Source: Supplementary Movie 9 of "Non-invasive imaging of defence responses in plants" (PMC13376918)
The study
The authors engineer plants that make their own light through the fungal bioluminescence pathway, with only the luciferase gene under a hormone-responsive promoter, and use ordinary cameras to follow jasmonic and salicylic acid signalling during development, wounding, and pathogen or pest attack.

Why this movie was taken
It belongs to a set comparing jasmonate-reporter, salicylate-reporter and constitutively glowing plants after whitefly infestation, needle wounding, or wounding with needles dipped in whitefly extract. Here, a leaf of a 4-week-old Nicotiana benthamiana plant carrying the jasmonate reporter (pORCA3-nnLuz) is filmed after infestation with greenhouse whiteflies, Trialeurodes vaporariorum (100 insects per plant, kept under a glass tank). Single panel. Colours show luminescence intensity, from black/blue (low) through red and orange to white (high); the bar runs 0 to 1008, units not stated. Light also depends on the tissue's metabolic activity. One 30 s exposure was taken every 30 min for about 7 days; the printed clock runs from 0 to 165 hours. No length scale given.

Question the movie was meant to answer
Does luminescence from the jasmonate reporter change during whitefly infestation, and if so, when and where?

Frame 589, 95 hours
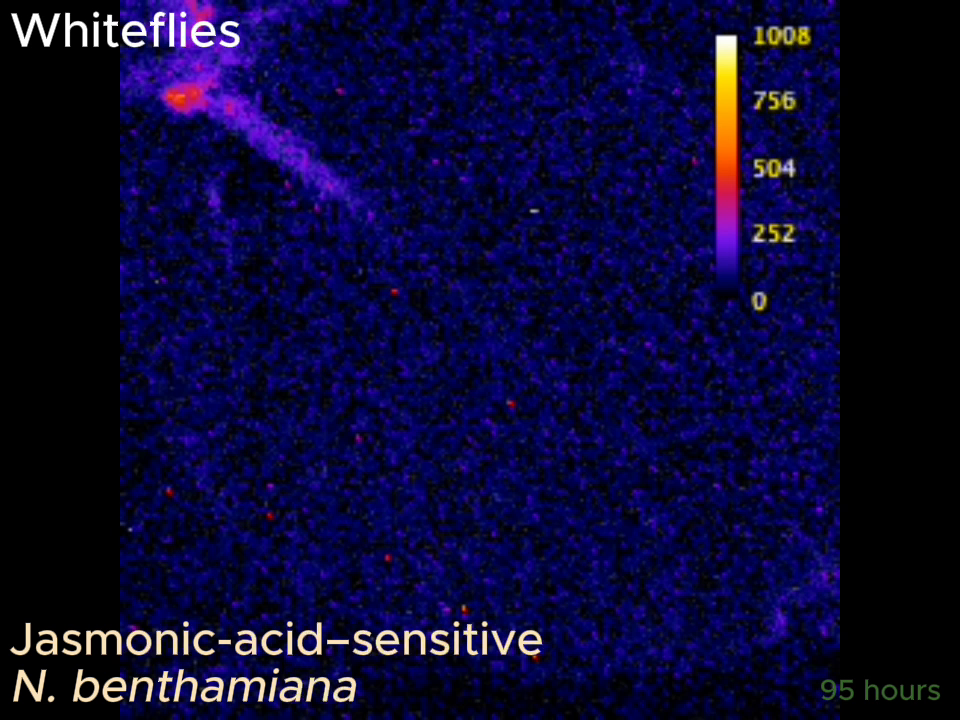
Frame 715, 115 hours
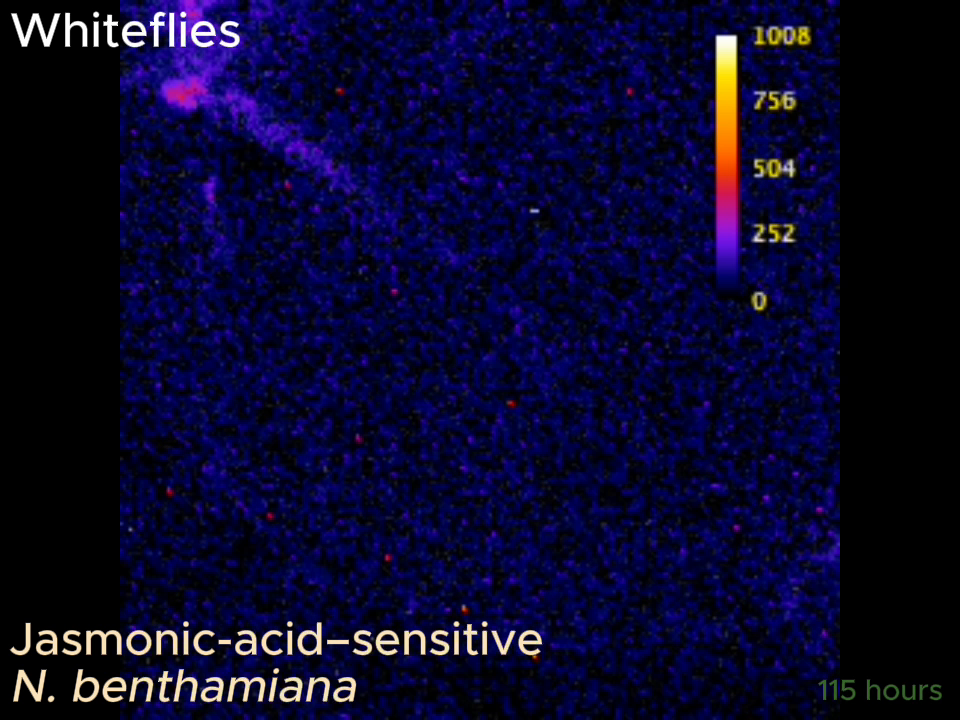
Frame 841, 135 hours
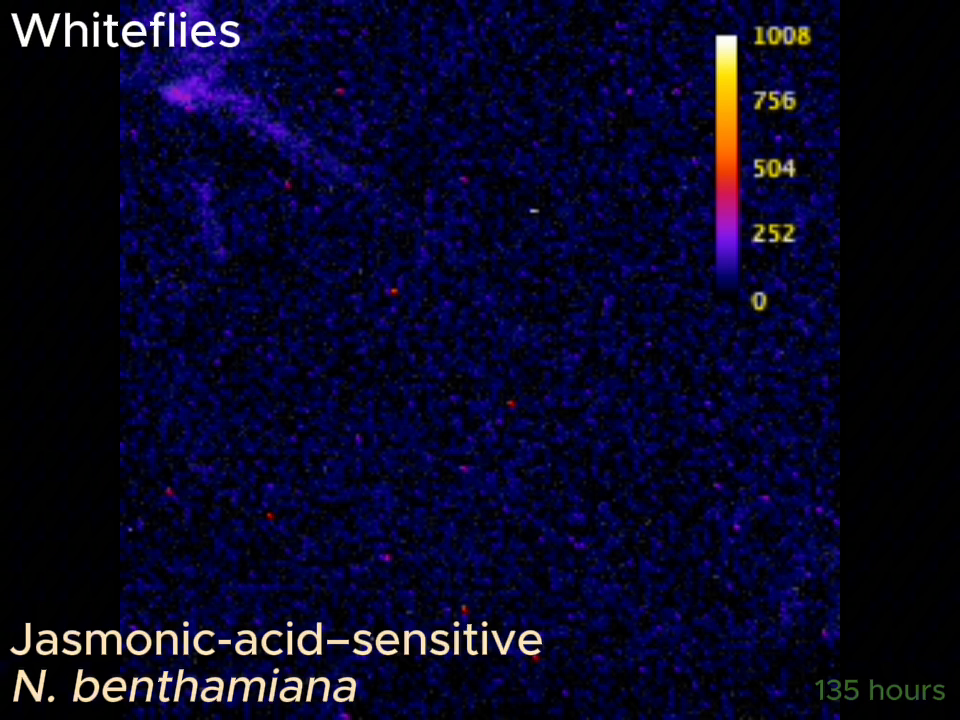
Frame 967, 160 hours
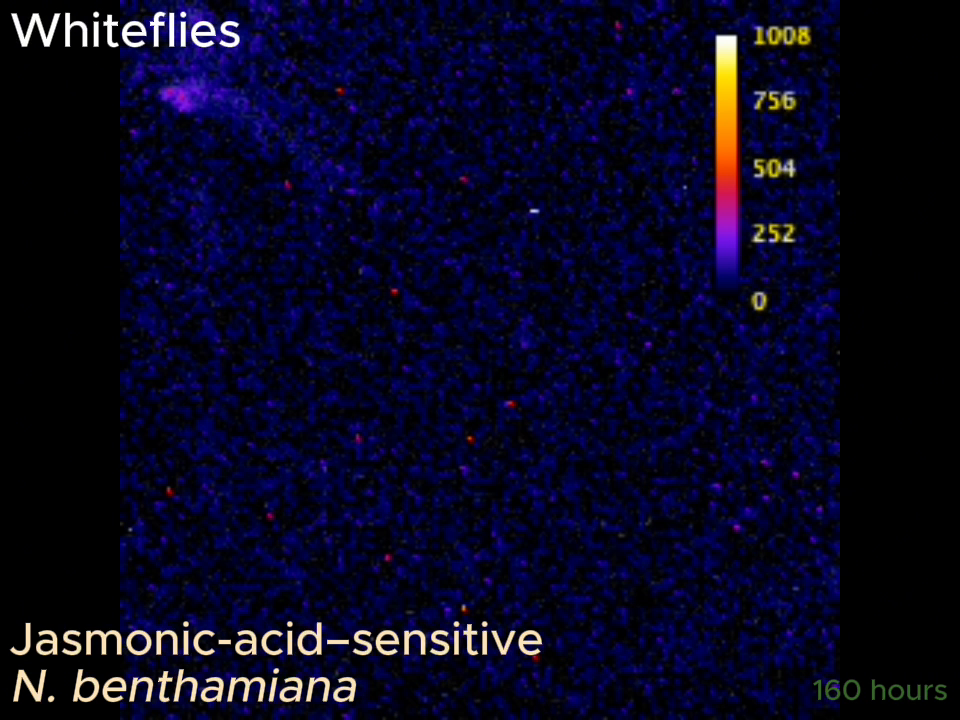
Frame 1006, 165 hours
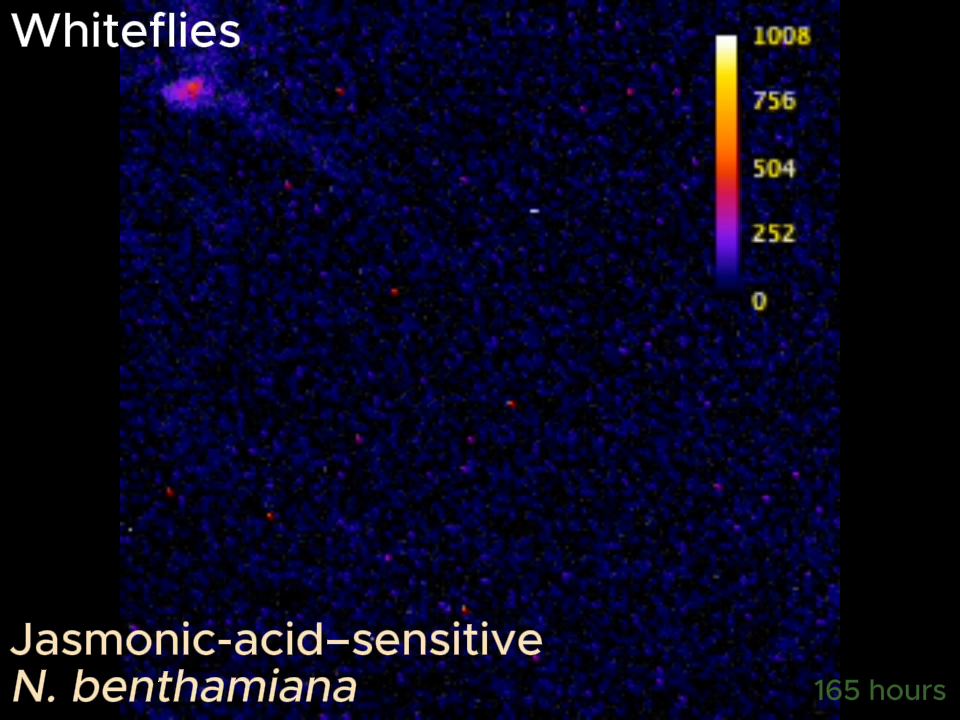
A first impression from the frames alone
A compact site at the apex relights in the last hours, against a week-long decline. Seen: at frame 977 the core is a uniform dim patch. By frame 1006 a small site on its petiole side has about doubled, to roughly 40% of the scale, while the adjacent core, petiole and blade do not recover. It is the only clear new local gain in an otherwise fading shoot. Inference: the position fits a leaf axil, so an axillary bud activating, or turning into view with its own luciferin supply, is one reading. Local jasmonate induction by feeding, egg laying or contact on tender tissue is another. A shared daily rebound would not be confined to one site. The movie ends before its duration can be judged.

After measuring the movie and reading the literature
Small spot at a fading shoot tip rebrightens
In the last five hours of a week-long film of one plant, a small spot at the fading shoot tip about doubled in brightness; the change is real, but the film cannot show whether a young bud moved into view, a bud became active, or the insects triggered a response.

The cause of this event cannot be tested from the available files: there is no room-light image at the end, no uninfested seven-day jasmonate plant and no second infested one. What can be said concerns one spot in one plant.

A Nicotiana benthamiana shoot reporting jasmonate activity as light fades for a week under whiteflies. Shortly before the film stops, one small lobe of its tip brightens. It read 125 ± 12 counts at 150-161.5 h, stepped to 186 at 162.5 h and reached about 270 by 166-167.5 h; 11 of the last 11 exposures are above baseline by at least 5 SD. The peak rose 2.4-fold over about 18 x 15 pixels. Petiole and blade kept dimming, but the old core and the tissue above rose slightly. Whole-apex light gained 31% with no matching loss nearby, so existing light did not merely shift.

A daily rebound was a serious rival because earlier apex maxima were about a day apart. Tested directly, it fails as the sole cause: a fitted rhythm predicts 100-103 counts at the end against 256 seen, and in 4 of 4 earlier windows at that phase the site did not gain.

The place is a pre-existing lobe at the node. In the one healthy jasmonate-reporter plant filmed for 1.5 months, compact axil spots are bright and side shoots later occupy about the same places, by eye. A young bud or leaf glowing more, or emerging from under a neighbour, is therefore the most economical reading. The abrupt first step favours uncovering, the continuing rise favours real gain; neither is shown.

Of 3 other seven-day movies with a measurable apex, 0 show a matching relighting. Each is limited. The constitutive plant's two node spots fade. The needle-wounded plant would have revealed an equal gain in counts but hardly an equal fold gain. The salicylate plant is cropped, and often shows local gains as large or larger at other times, so a local gain alone says little about cause. Whitefly-induced jasmonate remains possible and unsupported.

The paper does not report the event. It states that jasmonate plants did not respond to whiteflies; its figure of this plant stops at 80 h. The seven-day figure shows salicylate plants only. One late spot of unknown cause does not overturn that statement.

Verdict: observation confirmed, with a correction about the core; bud activation and jasmonate induction untested; probably one more bright young organ. The deposited raw images, a final daylight photograph and uninfested controls would decide it.

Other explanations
1. Daily rebound alone: lowered to about 0.1. For: whole-apex light peaked near 44, 68, 93 and 117 h, 165-168 h roughly fits that spacing, and the core and tissue above also rose. Against: tested in a check. A trend plus roughly 24-25 h rhythm fitted to 60-161.5 h predicts 100-103 counts at the site for 165-167.5 h; 256 were observed. In 4 of 4 earlier windows at that phase the site did not gain (ratios 1.01, 0.88, 0.93, 0.89) against 1.91 now. A rhythm may contribute to the core's smaller rise (predicted 181-201, observed 225).
2. Local jasmonate induction by whitefly feeding, egg laying or contact: about 0.15. For: jasmonate-responsive reporter, insects present, no matching gain in the constitutive plant (largest fold 1.37 at any sampled time, about 1.0 in the last window). Against: no insect seen, one event, the authors saw no jasmonate response, no uninfested control over these hours.
3. Dark-stress or low-carbon response of a bud: about 0.05. All lines fade, but lighting between exposures is not stated in the passages read.
4. Non-plant light or microbial glow: below 0.05; the site coincides with an existing lobe.
5. Hot pixel, cosmic ray, exposure or scale change: below 0.03; 11 consecutive exposures, extended footprint, blade still falling.

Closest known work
Nearest opened: PMC13376918, the source itself. Same line; Movie 14 and Supplementary Fig. 21 show bright apices and side shoots in healthy plants. Left as new: only the late, hours-scale relighting of one spot in one infested plant.
PMC7164954 (opened by keyword passages): stable autoluminescent N. benthamiana is brighter at shoot apical meristem and root tips, attributed to cell density, without hormone induction; younger leaves were dimmer than older ones, which limits the "young tissue is bright" argument. No jasmonate relighting in the passages read.
PMC5440562 (opened by keyword passage): jasmonate response repressed in two Arabidopsis bud experiments, induced in most poplar and grapevine bud samples; transcriptomes, no imaging.
PMC12941323 (abstract opening only): jasmonate in dark-induced leaf senescence.
PMC3808378 (abstract opening only): phloem feeders can suppress jasmonate defences; relevant against induction.

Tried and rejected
- Hot pixel or single bad exposure: rejected, 11 of 11 last exposures high over about 18 x 15 px.
- Global exposure or scale change: rejected, blade and petiole keep falling.
- Shift of the old core: rejected as sole cause, net +31% without matching loss.
- Daily rhythm as sole cause: disfavoured, predicted 100-103 against 256 observed.
- Equal gain in the constitutive plant: not found; two node spots went from about 7.6 and 6.9-7.1 thousand counts to about 6.5-6.7 thousand.
- Needle jasmonate plant: maximum gain 36 counts by noise. Sensitivity test: the main movie's gain added in counts is found at 184 (full), 95 (half) and 53 (quarter), missed at one tenth (39); a 2.4-fold gain of that apex's own light gives 56, only modestly above noise. So an equal gain in counts is excluded in the box tested, an equal fold gain only weakly.
- Salicylate + whitefly plant: local fold gains of 1.5-4.3 occur at many earlier times and 1.22 in the last window. Moving organs and spots there make such gains common, which weakens any claim that a local gain is special in itself.
- Axil-spot onset in Movie 14: judged by eye, not timed.
- A call on an unopened folder failed.

